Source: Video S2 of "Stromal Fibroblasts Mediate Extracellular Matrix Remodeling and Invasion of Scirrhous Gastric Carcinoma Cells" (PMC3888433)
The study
The authors culture human scirrhous gastric carcinoma cells and fibroblasts from the same type of tumour, alone or together, on a thick layer of Matrigel (a 3D extracellular matrix gel). They film the cells and test how each cell type, and the combination, behaves on the matrix and acts on it.

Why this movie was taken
It is one of a set of three comparing carcinoma cells alone, fibroblasts alone and the two together. This one shows 44As3 carcinoma cells alone, with no fibroblasts and no drug mentioned. The cells appear in greyscale transmitted light; no fluorescent cell label is mentioned for them. The red dots are fluorescent polystyrene microbeads, 1.0 µm across, embedded in the Matrigel as position markers, so bead displacement reports movement of the matrix. Single panel, one frame every 5 min for 8 h 45 min, 105 frames. No clock or scale bar is visible in the frames supplied; the scale is not stated.

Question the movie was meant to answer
How do the carcinoma cells behave when cultured alone on 3D Matrigel, and do the beads in the matrix move, by how much and in what direction relative to the cells?

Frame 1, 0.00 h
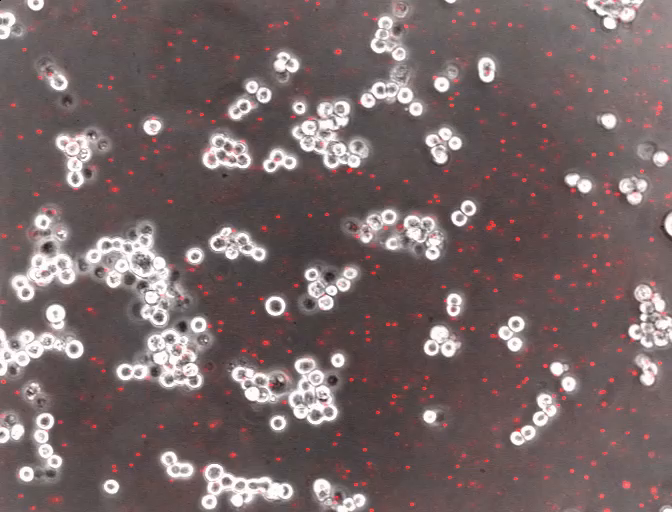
These 44As3 carcinoma cells sit on a soft bed of Matrigel, a basement-membrane gel rich in laminin and collagen IV. In other systems, cells grip such a gel through integrins, and actomyosin contraction passes through those adhesions into the matrix. A pulling cell draws the gel inward, while a pushing or digesting cell displaces or loosens it. The embedded microbeads report this mechanical output: beads converging on cells would mean traction, whereas a shared shift of the whole field would mean drift of the gel or stage. Scirrhous gastric cancer is a stiff, fibroblast-rich tumour, so the experiment asks how much matrix remodelling the carcinoma cells can do without their stromal partners.

At the start the cells are almost all round and phase-bright, with no obvious spreading or long protrusions, as expected of cells recently seeded or only weakly attached. They lie singly, in pairs, in short chains and in irregular clumps, where touching cells keep distinct outlines rather than merging into a compact mass. Some cells are blurred and dark, so they probably lie at another depth, either stacked on neighbours or settled into the gel. Beads are scattered between the clusters with no clear gathering around them, but a single frame cannot show whether the matrix is already under tension.

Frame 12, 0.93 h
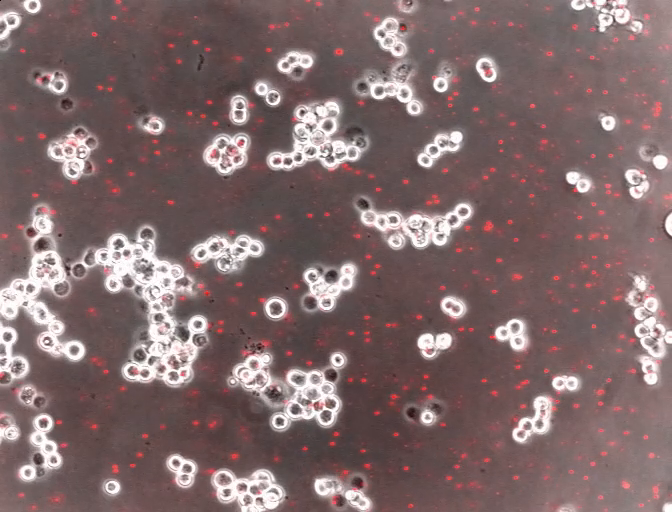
The carcinoma cells are joining into larger groups and rearranging within them, with little sign that they load the gel. A short three-cell chain meets the large upper-central cluster by about 0.5 h and stays as its arm. A neighbouring pair becomes the end of another chain, a lone cell joins a nearby clump, and the two big clusters on one side draw into a continuous mass. A four-cell rosette also opens into a row, so contacts within groups remain loose enough for cells to roll or slide past one another.

The cells stay round and phase-bright, without visible spreading. Beads in the open gel hold nearly the same positions while adjacent cells move by a cell diameter or more, which argues against both strong traction and field-wide drift. Weak matrix grip combined with cell-cell adhesion is the likely explanation, although fluid movement could help bring loosely attached cells together. Bead signal over some clusters cannot distinguish beads beneath cells from beads stuck to them.

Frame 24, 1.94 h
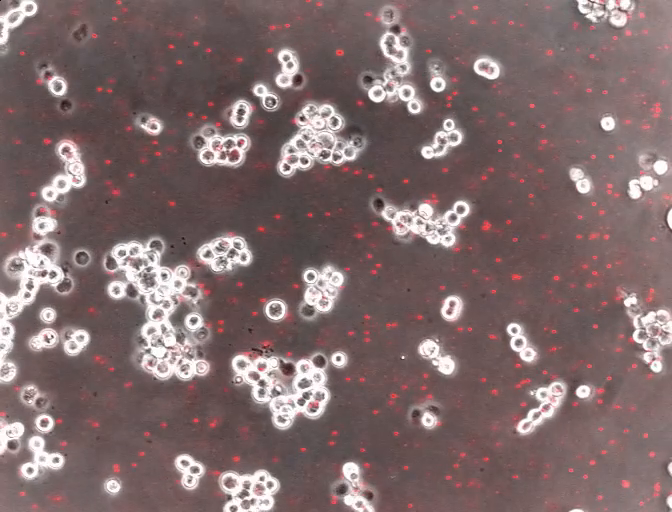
The carcinoma cells keep trading neighbours, and several groups now round up while others come apart. The two adjoining lower-central clumps merge by about 1.4 h, the upper-central cluster folds in its side arm, and the long chain nearby shortens and thickens. Tightening cell-cell adhesion, perhaps with cortical contraction, would explain this. The contacts remain reversible: a short chain separates from the left-hand mass by about 1.1 h, a compact group above it unrolls into a chain after 1.6 h, and a cell that joined the lower-right chain is separate again by the end.

One large round cell freed from the left-hand mass very probably divides. It elongates at about 1.25 h, pinches in the middle by 1.35 h and is a pair of smaller round cells by 1.5 h. A dim body lying at another depth was already beside it before the split, so it is probably a neighbour rather than a third daughter.

Beads in the open gel shift by less than a tenth of a cell diameter, even beside merging clusters. Compaction therefore seems to be driven mainly by forces between cells, with little transmitted to the Matrigel, and the cells still show no obvious spreading.

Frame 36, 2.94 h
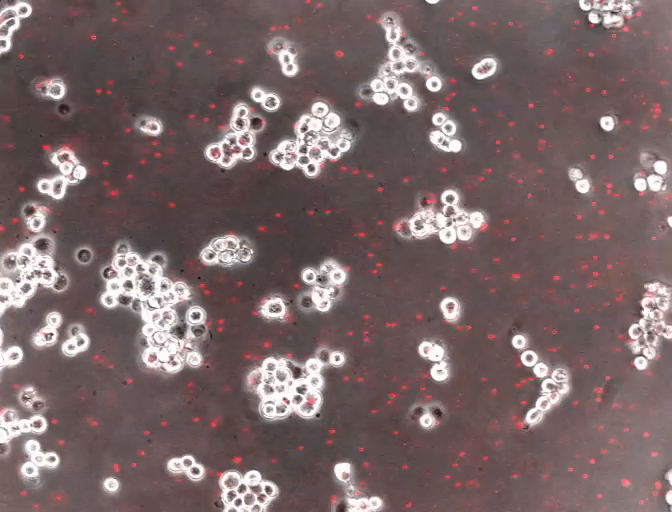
The carcinoma cells can cross the gel as well as rearrange within groups. The cell that left the lower-right chain moves about four cell diameters in a fairly steady path to the right-edge cluster, reaching it by about 2.9 h. It stays round, with no visible leading protrusion. Weakly adhesive, bleb-based or rolling motility could explain this, although local fluid flow cannot be excluded.

The chain it left then gains a neighbouring three-cell chain after 2.78 h, and a pair joins the upper-left clump by about 2.3 h. The lower-central cluster draws in its left arm and closes much of its central notch, while the left-central mass thickens at its waist. Cell-cell adhesion with cortical tension probably drives both changes.

A large isolated cell near the centre abruptly becomes lobed by 2.94 h, perhaps dividing or blebbing.

Beads beside these moving cells show no sudden displacement, so no single rearrangement visibly tugs the gel. A slow common creep has built up since the start, however: beads in all four outer parts of the field now lie about 0.15 to 0.25 cell diameter nearer to the cell-rich left-central region. Weak summed traction could do this, but so could relaxation of the gel. Because opposite sides move inward, stage drift alone cannot explain it.

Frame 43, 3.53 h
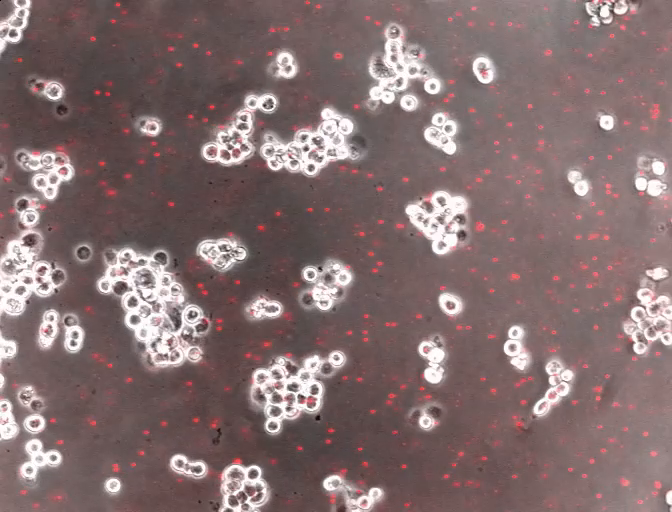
The carcinoma cells go on making and breaking contacts. The three-cell chain that joined the lower-right chain comes away again by about 3.1 h, so that link lasted only some 20 minutes, as expected of weak or immature adhesions. Elsewhere the upper pair attaches to the clump beside it by the end.

The right-central cluster draws in its side arm and is compact by about 3.4 h, while the upper-central cluster instead stretches sideways. Cortical tension and cell-cell adhesion probably pull the first together. The second shows that rounding up is not a one-way process, since cells still slide past one another.

The lobed cell near the centre stays knobbly for half an hour and ends as a smooth round body beside a lobed one. A blebbing division could explain this, but so could early apoptotic fragmentation or an overlapping cell.

Beads beside the compacting cluster and the splitting chain make no abrupt move, so these rearrangements still transmit little visible force of their own. The slow inward creep of the gel continues underneath, at about a fifteenth of a cell diameter along the upper edge in this interval.

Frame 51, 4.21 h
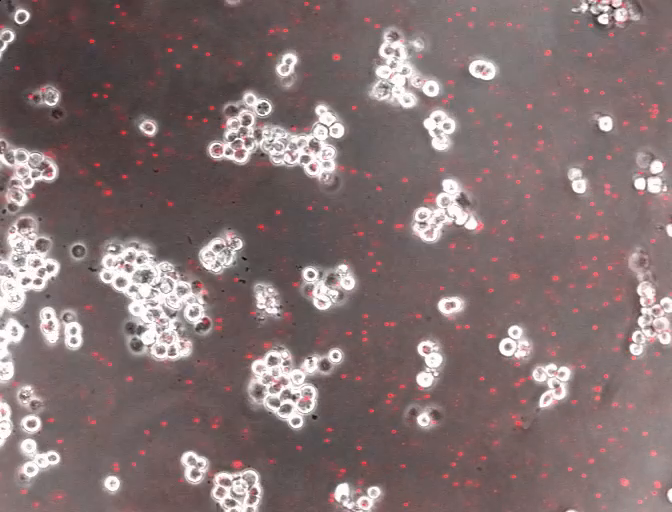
One isolated carcinoma cell body near the centre, probably the one that turned lobed earlier, now appears to be dying. Its smooth round part is lost by about 3.8 h, and the whole body becomes a loose cluster of small granules that persists to the end. This favours apoptotic fragmentation over the blebbing division suggested earlier, although no death marker confirms it. Poor matrix attachment could contribute, as in anoikis, but its neighbours stay intact.

The living cells keep remodelling their groups. The two large upper clusters close their gap and touch by about 4.1 h, while a three-cell chain at lower left folds into a compact knot. The right-central cluster, compact at 3.4 h, opens into two lobes joined by a narrow waist, so even tightened contacts can be undone.

Beads between the merging upper clusters and around the opening right-central one shift by less than about an eighth of a cell diameter, without any jump when contacts change. Their small steps nevertheless keep adding up in the same inward sense: since the start, beads near the upper left edge have moved about 0.4 cell diameter toward the cell-rich part of the field. The gel is therefore creeping inward, from weak shared traction or from its own relaxation.

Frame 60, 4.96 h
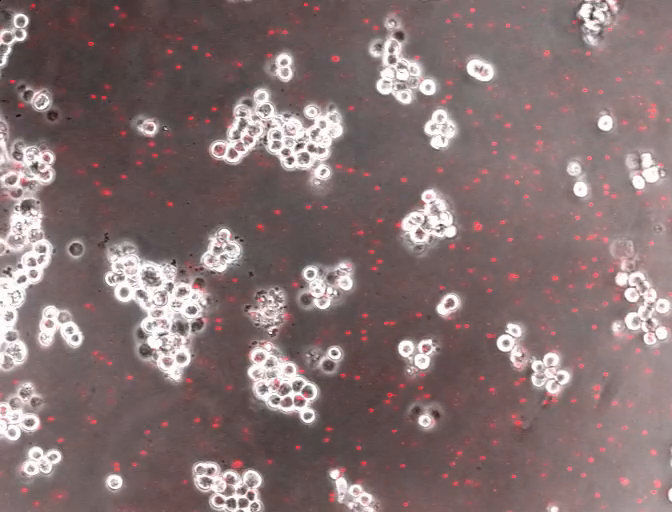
The granular body near the centre keeps spreading: its bright granules loosen and dark particles collect around its edge, so by 4.96 h it covers clearly more area than at 4.21 h. This fits continuing apoptotic breakdown, perhaps with secondary lysis, although violent blebbing or trapped debris could contribute.

A second cell probably dies in the lower-central cluster's side arm. The bright lobed cell in the arm's middle turns within about 5 minutes, at 4.6 h, into a dim cluster of granules that does not recover. Such a sudden loss of phase brightness suggests lysis of a cell already breaking up. The arm is cut there, leaving its end cells behind, so this break reflects failure of a cell rather than of a contact alone.

The living cells mostly gain contacts. The right-central cluster reverses its opening, closing its waist after about 4.5 h into one compact mass. A three-cell group joins the bottom cluster by about 4.5 h, a short vertical chain folds into a triangle, and the two lower-right groups come together near the end. Cell-cell adhesion and cortical tension remain the likely drivers.

The bead beside the right-central cluster barely moves while the cells retract from it, so this compaction does not visibly drag the adjacent Matrigel. Across the wider field the slow inward creep goes on, still less than a tenth of a cell diameter in this interval.

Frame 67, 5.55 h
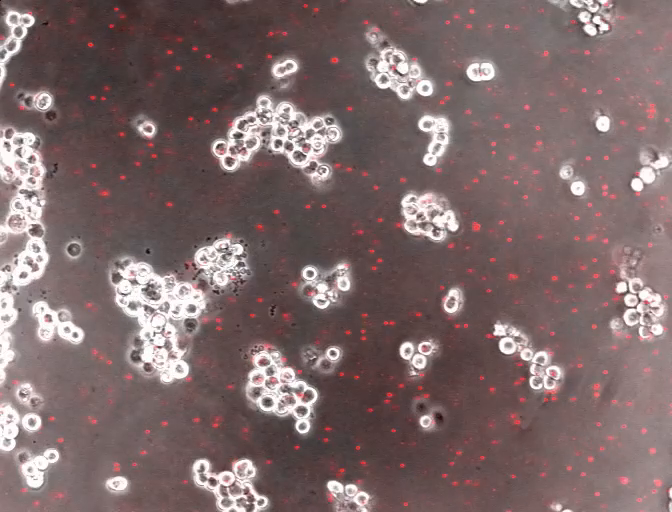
The granular body near the centre joins a living cluster as a coherent mass. It stays roughly in place until 5.3 h, lies beside the small cluster to its upper left by 5.38 h and is attached by 5.47 h, with a few dark particles left behind. It crosses between two and three cell diameters in about 10 minutes. Apoptotic remains, perhaps held together by sticky released DNA, could have been carried by fluid or drawn in by cells. A round phase-bright profile is visible inside the body before and during the move, so it may have held a surviving cell, and the reading of the whole body as dead is less secure. Engulfment is possible but not visible.

The living cells keep reshaping their groups. The upper-right cluster folds in its arm by 5.22 h and the right-central one rounds up, while the four-cell rosette unrolls into a hooked chain. The upper pair links to the large upper cluster at about 5.22 h, then separates by 5.38 h. Between the two lower-right groups, one or two cells have become granular and lobed, so probable blebbing or breakdown is no longer confined to the centre and the lower-central arm.

Beads along the granular body's path stay put as it passes, and those beside the rounding cluster show no jump, so even fast movement across the Matrigel leaves it locally undeformed. The slow inward creep of the outer beads continues at the same small pace.

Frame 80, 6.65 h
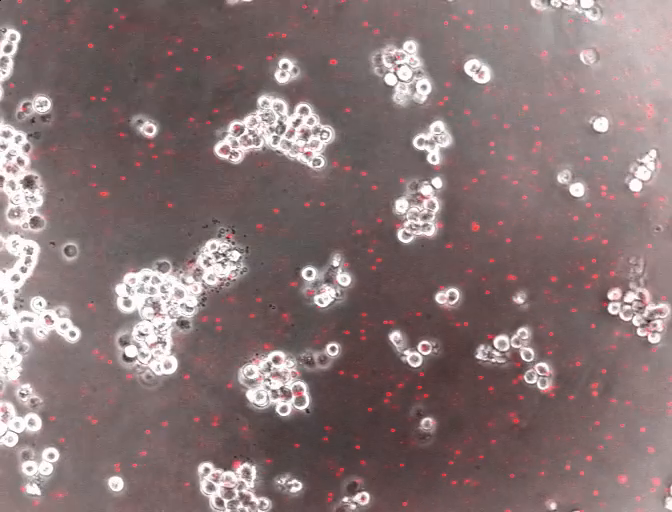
The carcinoma cells continue to shuffle contacts, now with whole clusters changing shape and turning. The right-central cluster, rounded at 5.55 h, pushes out one side from about 5.9 h, elongates and swings upright by 6.5 h. Cells sliding past each other under uneven cortical tension probably do this, perhaps with some rotation of the poorly anchored cluster.

The cluster that took in the granular body joins the left-central mass, while dark particles persist around its free edge. The lower-central cluster draws in its trailing cell by about 6.3 h, and a nearby four-cell chain links to the left-edge mass by the end.

Several cells become unstable in outline. A body leaves the small group at the lower edge at about 5.7 h, briefly drawn out with a trailing tail, turns knobbly, crosses about three cell diameters toward the bottom cluster by 6.3 h, then slows. Granular fragments separate from the lower-right group by about 6.5 h, and a cell on the bottom cluster also turns knobbly. In a small trio, one cell turns irregular and then elongated by 6.65 h. Blebbing, cell death or, for the elongated forms, brief spreading could explain these shapes.

Beads beside the turning cluster and around the trio make no abrupt move, so this larger reshaping adds no visible local pull. The common inward creep persists, and beads near the upper left edge have now moved about 0.6 cell diameter since the start.

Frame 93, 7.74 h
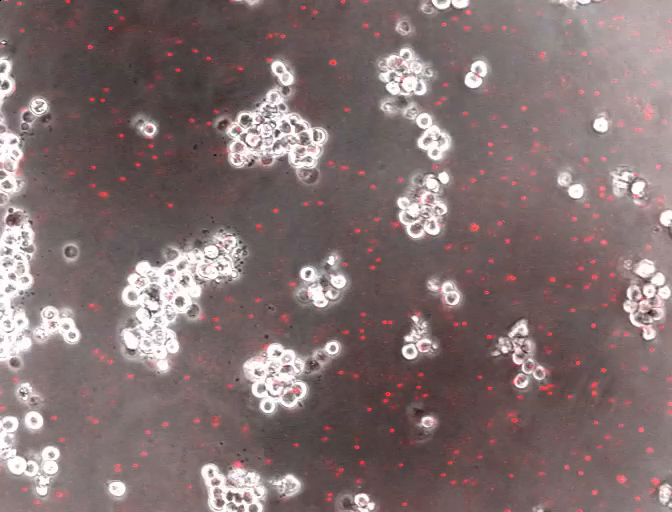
The carcinoma cells keep consolidating, with contacts forming and failing. The large upper cluster draws its arms in and fills the notch between them, and the upper pair swings round to sit end-on at its apex by 7.74 h. The hooked chain at the left edge folds into the neighbouring mass by about 7.24 h, and the neck to the granule-bearing cluster broadens, probably as cells slide along it under cortical tension. Below the upper-right cluster, cells stretch out after 7.4 h and nearly bridge to the rosette-derived group. The four-cell chain leaves the left-edge mass at about 7.1 h, touches it again at about 7.4 h and is free once more by 7.6 h. The knobbly body that came from the lower-edge group lies almost against the bottom cluster, whose own knobbly cell lifts off at about 7.0 h and settles back as a granular patch.

The elongated cell in the small trio does not stay spread: it becomes knobbly, with a brief pointed projection near 7.24 h, and dark particles gather beside it. Blebbing or fragmentation now seems likelier than spreading.

Beads beneath the compacting upper cluster and beside the bridging cells show no local jump, so tension still appears to act mainly between cells. Over the whole field the gel goes on creeping inward, by a little under a tenth of a cell diameter along the upper edge in this interval.

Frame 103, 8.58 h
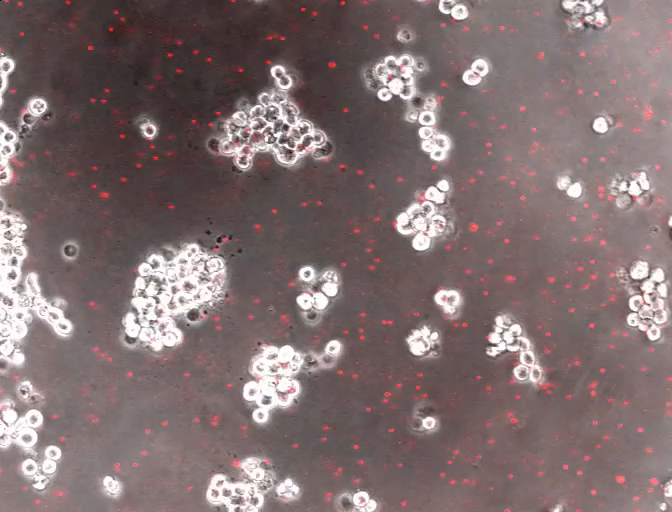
The left-central mass completes the strongest compaction of this interval without a matching pull on the gel beside it. Its granule-bearing arm shortens gradually until about 8.16 h, then faster, leaving one broad oval by 8.58 h, probably through cell-cell adhesion and cortical tension. Dark particles stay where the arm's tip had been, so some debris rests on the Matrigel rather than travelling with the cells, and the bead signal among them holds its place as the arm withdraws.

Elsewhere the upper-right cluster and rosette-derived group now join through a chain, and the small trio gathers into a knobbly rosette. The upper cluster instead widens at its base and reopens part of its notch. A lone lower-left cell turns lobed after about 8.3 h, through blebbing or possibly division.

Over nearly nine hours these carcinoma cells mainly aggregate, rearrange and separate, while the gel moves slowly but measurably. Beads near the upper edge have moved about 0.7 cell diameter and those near the lower edge about 0.4 to 0.5, inward from all four outer regions toward the cell-rich left-central part of the field. The motion is gradual and not tied to single compactions. Weak summed traction is possible, but gel relaxation cannot be excluded.

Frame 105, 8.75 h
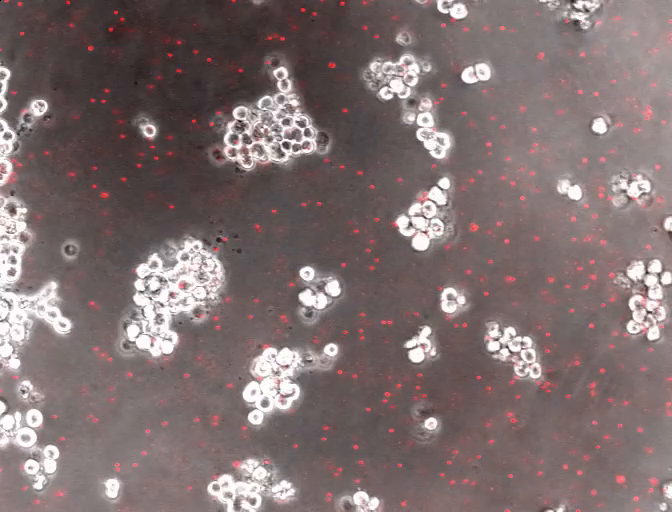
The carcinoma cells end the recording still rearranging within groups, and even their fastest compactions are reversible. The upper cluster closes its reopened notch by about 8.67 h and pulls its left side in, while the pair at its apex swings over and then stands upright again. The left-central mass goes the other way: its broad oval becomes indented and narrows above its lower lobe by 8.75 h, so the earlier compaction was not a stable end state. Shifting cortical tension across weak cell-cell contacts probably accounts for both. The lower-right chain folds its tail into its parent group. At the left edge, where a chain meets the mass, one cell stands out as a finger longer than a cell diameter, a rare departure from the round shape that could be brief spreading or blebbing.

The knobbly rosette loosens into one intact round cell and several smaller bright bodies, which leaves both blebbing and fragmentation possible. The lone lower-left cell rounds up, then ends two-lobed, so division remains possible.

Open-gel beads around the upper cluster and left-central mass do not measurably move in these last 10 minutes. Bead signal becoming clearer within that mass probably reflects cells shifting over it or a focus change, rather than matrix being gathered.

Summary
The 44As3 carcinoma cells act as weakly anchored, mutually adhesive units. They stay mainly round and phase-bright, without stable spreading or long invasive protrusions. From 0 to 3 h, singles, pairs and short chains join larger groups, but one link made near 2.9 h fails within about 20 minutes. The two large upper clusters meet by about 4.1 h, and the left-central mass takes in a granular, possibly apoptotic body (5.5–6.65 h) and compacts strongly by 8.58 h. Compaction reverses repeatedly, as in the right-central cluster (3.4–4.5 h) and the left-central mass at 8.75 h. Cell-cell adhesion and cortical tension probably drive this, with cells rolling or sliding over one another. One cell very probably divides (1.25–1.5 h), and from about 3 h several cells turn knobbly or granular, so some blebbing or death accompanies the aggregation.

The Matrigel shows no sharp local deformation beneath rearranging clusters, but it is not still. Beads creep steadily inward through the recording, by less than a tenth of a cell diameter between most notes and by about half to three quarters of a diameter in total.

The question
Cell behaviour is clear: carcinoma cells alone aggregate, exchange neighbours and separate, without forming a spread network (compare 0, 4.96 and 8.75 h).

The beads do move. Over 8.75 h the median displacement is about 0.6 cell diameter (a cell is about 15 pixels across; the true scale is not given). Beads near the upper edge move about 0.7 diameter, at the lower right about 0.5 and at the lower left about 0.4. All four outer regions move inward, toward the cell-rich left-central part of the field. Part of the motion is a shared shift, but opposite sides approach each other, so stage drift alone cannot explain it. The gel shortens by about 3% along one axis and 1.6% along the other, so a uniform change in magnification does not explain it either. With the shared shift removed, beads still close in on the upper and left-central clusters by about a quarter to a third of a diameter, against less than a tenth in the cell-poor right and lower-right gel. This suggests weak, summed traction by the clusters, but gel settling or relaxation remains possible without a cell-free gel.

In the companion movies the same measure of gel displacement gives roughly twice as much for fibroblasts alone and about five times as much for the coculture, where the figure is less secure because beads travel far. Carcinoma cells alone are therefore weak remodellers rather than non-remodellers. A review by the same field describes scirrhous carcinoma cells alone as not strongly invasive on Matrigel, and contact with them as raising the contractility of fibroblasts (PMC4695876).

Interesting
1. The gel creeps inward gradually and unevenly, most around the cell-rich regions. Weak summed traction or gel relaxation could cause it. I am confident of the displacement and unsure of its cause. Test: track beads in 3D with and without blebbistatin, and in cell-free gel.

2. Some lone cells barely travel while grouped cells rearrange. One near the right side shifts about half a diameter in the same sense as nearby beads over 8.75 h, so it may be attached to the gel, with movement elsewhere depending on neighbours. Confidence is moderate. Test: compare motility across seeding densities, block integrin β1, and image E-cadherin and adhesions.

3. The granular body crosses to a living cluster within about 10 minutes (5.3–5.47 h) and leaves dark particles at the arm's former tip. It could be sticky apoptotic remains, later engulfed, or a group still partly alive, since a round bright profile is visible inside it. It is not unique: a cell in the lower-central arm turns abruptly to dim granules at 4.6 h, and others at the lower right and lower edge become granular or knobbly later. Confidence in the transfer is high, in death moderate, in engulfment low. Test: a live caspase-3/7 reporter, a membrane-permeability dye, a pH-sensitive engulfment label and DNase.

